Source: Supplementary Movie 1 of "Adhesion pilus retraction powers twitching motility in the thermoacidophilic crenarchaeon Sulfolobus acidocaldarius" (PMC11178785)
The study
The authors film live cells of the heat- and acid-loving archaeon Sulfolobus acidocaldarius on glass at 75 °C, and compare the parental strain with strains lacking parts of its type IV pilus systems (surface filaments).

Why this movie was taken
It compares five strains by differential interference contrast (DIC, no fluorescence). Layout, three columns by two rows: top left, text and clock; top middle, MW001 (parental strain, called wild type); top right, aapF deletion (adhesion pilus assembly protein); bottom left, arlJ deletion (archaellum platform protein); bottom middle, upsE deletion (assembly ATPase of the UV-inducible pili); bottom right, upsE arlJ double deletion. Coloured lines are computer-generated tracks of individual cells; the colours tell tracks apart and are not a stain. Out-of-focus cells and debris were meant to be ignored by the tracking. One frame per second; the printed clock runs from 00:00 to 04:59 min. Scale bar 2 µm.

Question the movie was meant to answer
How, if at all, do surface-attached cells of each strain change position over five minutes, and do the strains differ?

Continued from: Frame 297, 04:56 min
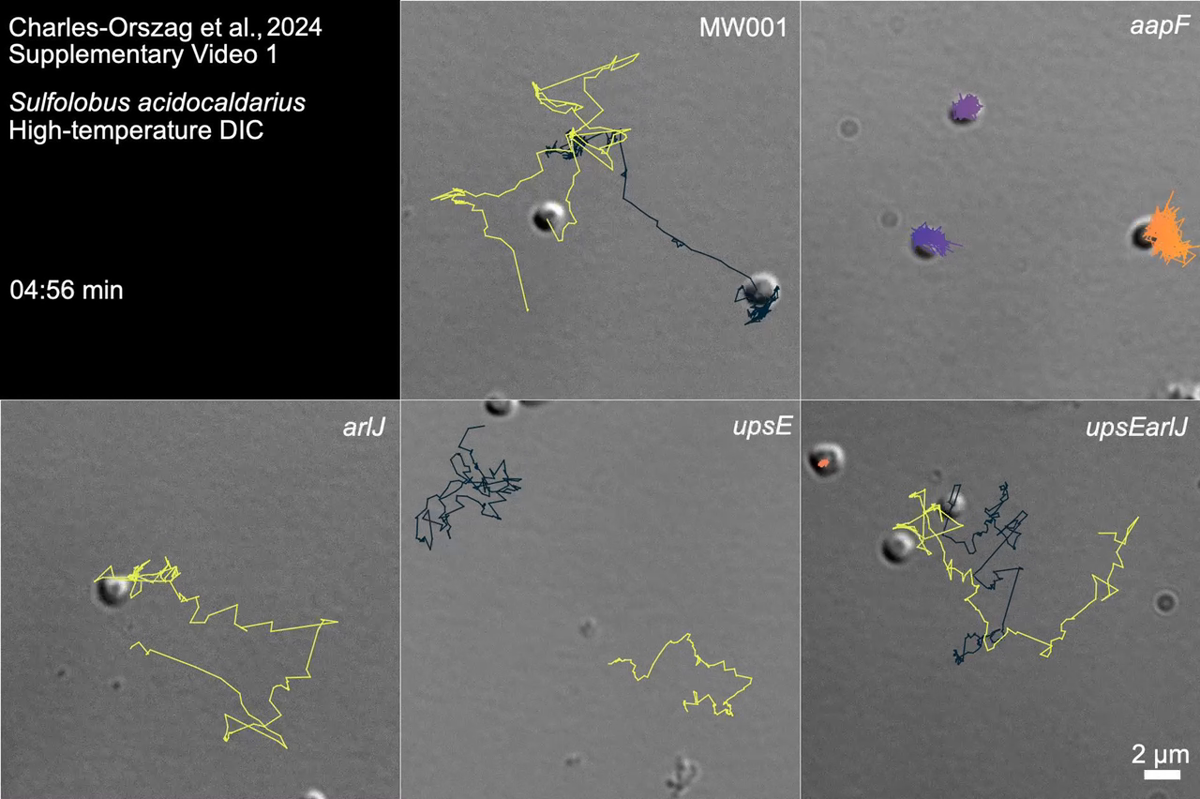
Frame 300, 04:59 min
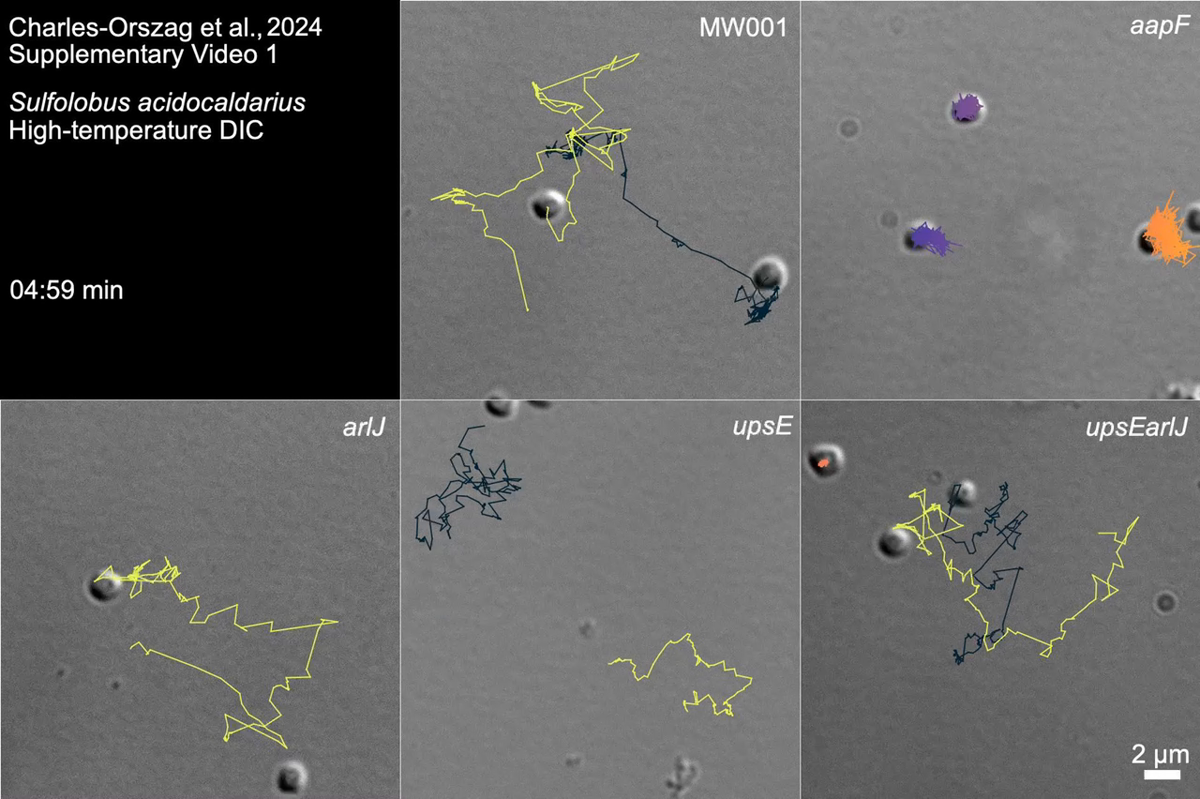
The system ends as it ran: cells with AapF make small moves around attached positions, while *aapF* cells only swing. In these three seconds the parental cells shift about 0.5–1 µm and the *arlJ* cell about half a micrometre, too little to separate pulling from jiggle. The double-mutant roamers part to nearly 5 µm, the upper one sharpening and then softening, so no lasting bond holds them. A second *arlJ* cell comes into view in fairly sharp relief and shifts 1–2 µm; without an archaellum, it probably drifted in or crawled. The *upsE* pair stays side by side.

The *aapF* cells swing about 1 µm or less. Their tether is unknown; from other work this species also makes thin "threads", not type IV pili, which might hold without pulling.

Over five minutes, the double mutant argues that Aap pili suffice for walking, and *aapF* that they are needed. Whether they retract, and what drives it without a recognised PilT, remains unseen.

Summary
*Sulfolobus* cells on glass alternate between gripping, stepping and partial lift-off. The likely motor is the Aap pilus, which would anchor ahead and pull, although no filament is visible. The parental walker moved about 6 µm by 00:10, gripped for over a minute, ran again from 01:48, jumped about 6 µm within one second (02:17–02:18), and made two more one-second jumps of about 3 µm at 03:47 and 04:08. Its neighbour stayed local until about 01:45, then travelled and ended nearly 15 µm from its start. The *arlJ* cell ran about 8 µm by 00:50 and looped back, so swimming is unlikely. The *upsE* cells also took turning steps; one lost its hold on the glass around 03:12–03:15. Two double-mutant cells roamed, met at 04:28 and parted by 04:56, while a third stayed fixed throughout. Neighbours moved in different directions, which argues against flow or stage drift. The *aapF* cells swung fast within patches up to about 4 µm across and stayed there.

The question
Partly answered. Cells of all four strains with AapF change position in stop-and-go, turning paths, whereas the three tracked *aapF* cells finish within about 2 µm of their starts. Over 30 seconds the travelling cells typically move 2–4 µm and go further over longer times; *aapF* cells move about 0.4–1.6 µm whether given 5 seconds or 60, as expected for tethered jiggling. The contrast is visible by 01:03, strong by 02:13 and 03:38, and clearest at 04:59. Neither the archaellum nor Ups pili are required, and the double mutant suggests that Aap pili can drive movement without them. The movie cannot rank the motile strains: each has one to three tracked cells in one field, some stretches include lifted drift, and the fixed double-mutant cell shows wide variation. Some straight track strokes bridge seconds when the cell was elsewhere, so they are not single pulls. Pilus retraction is unseen here, and *aapF* complementation is not shown; a companion movie of this study, with surface-labelled double-mutant cells, does show filaments several micrometres long reaching out from a cell.

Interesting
1. *aapF* cells stay tethered without Aap pili. One swings across an elongated patch and blurs repeatedly, as if pivoting on a flexible link. I am fairly sure of the tethering, but not of its nature; Ups pili, archaella or thin threads are candidates. From other work, cells lacking all three pilus-type filaments but keeping threads still retain about a quarter of normal adherence (PMC9715654). Deleting each in the *aapF* background and imaging labelled filaments would test this.

2. One double-mutant cell barely moves for five minutes while its genetically identical neighbours roam. It may lack active pili, be held by opposing ones, or be dead. The immobility is clear, the cause unknown. Viability staining and pilus labelling of individual cells could separate these.

3. The parental walker's one-second jumps of about 3–6 µm far exceed its usual steps. The jumps at 03:47 and 04:08 land within about 0.3 µm of each other, which favours recoil to an anchored filament. An archaellum-driven hop is not excluded for this cell, but speed alone does not require one: the *arlJ* cell swings about 6 µm in three seconds, and in the labelled companion movie a double-mutant cell blurs and shifts about 3 µm in about one second. Filming these strains at higher frame rates with labelled pili, and measuring forces in an optical trap, would help distinguish release from swimming.

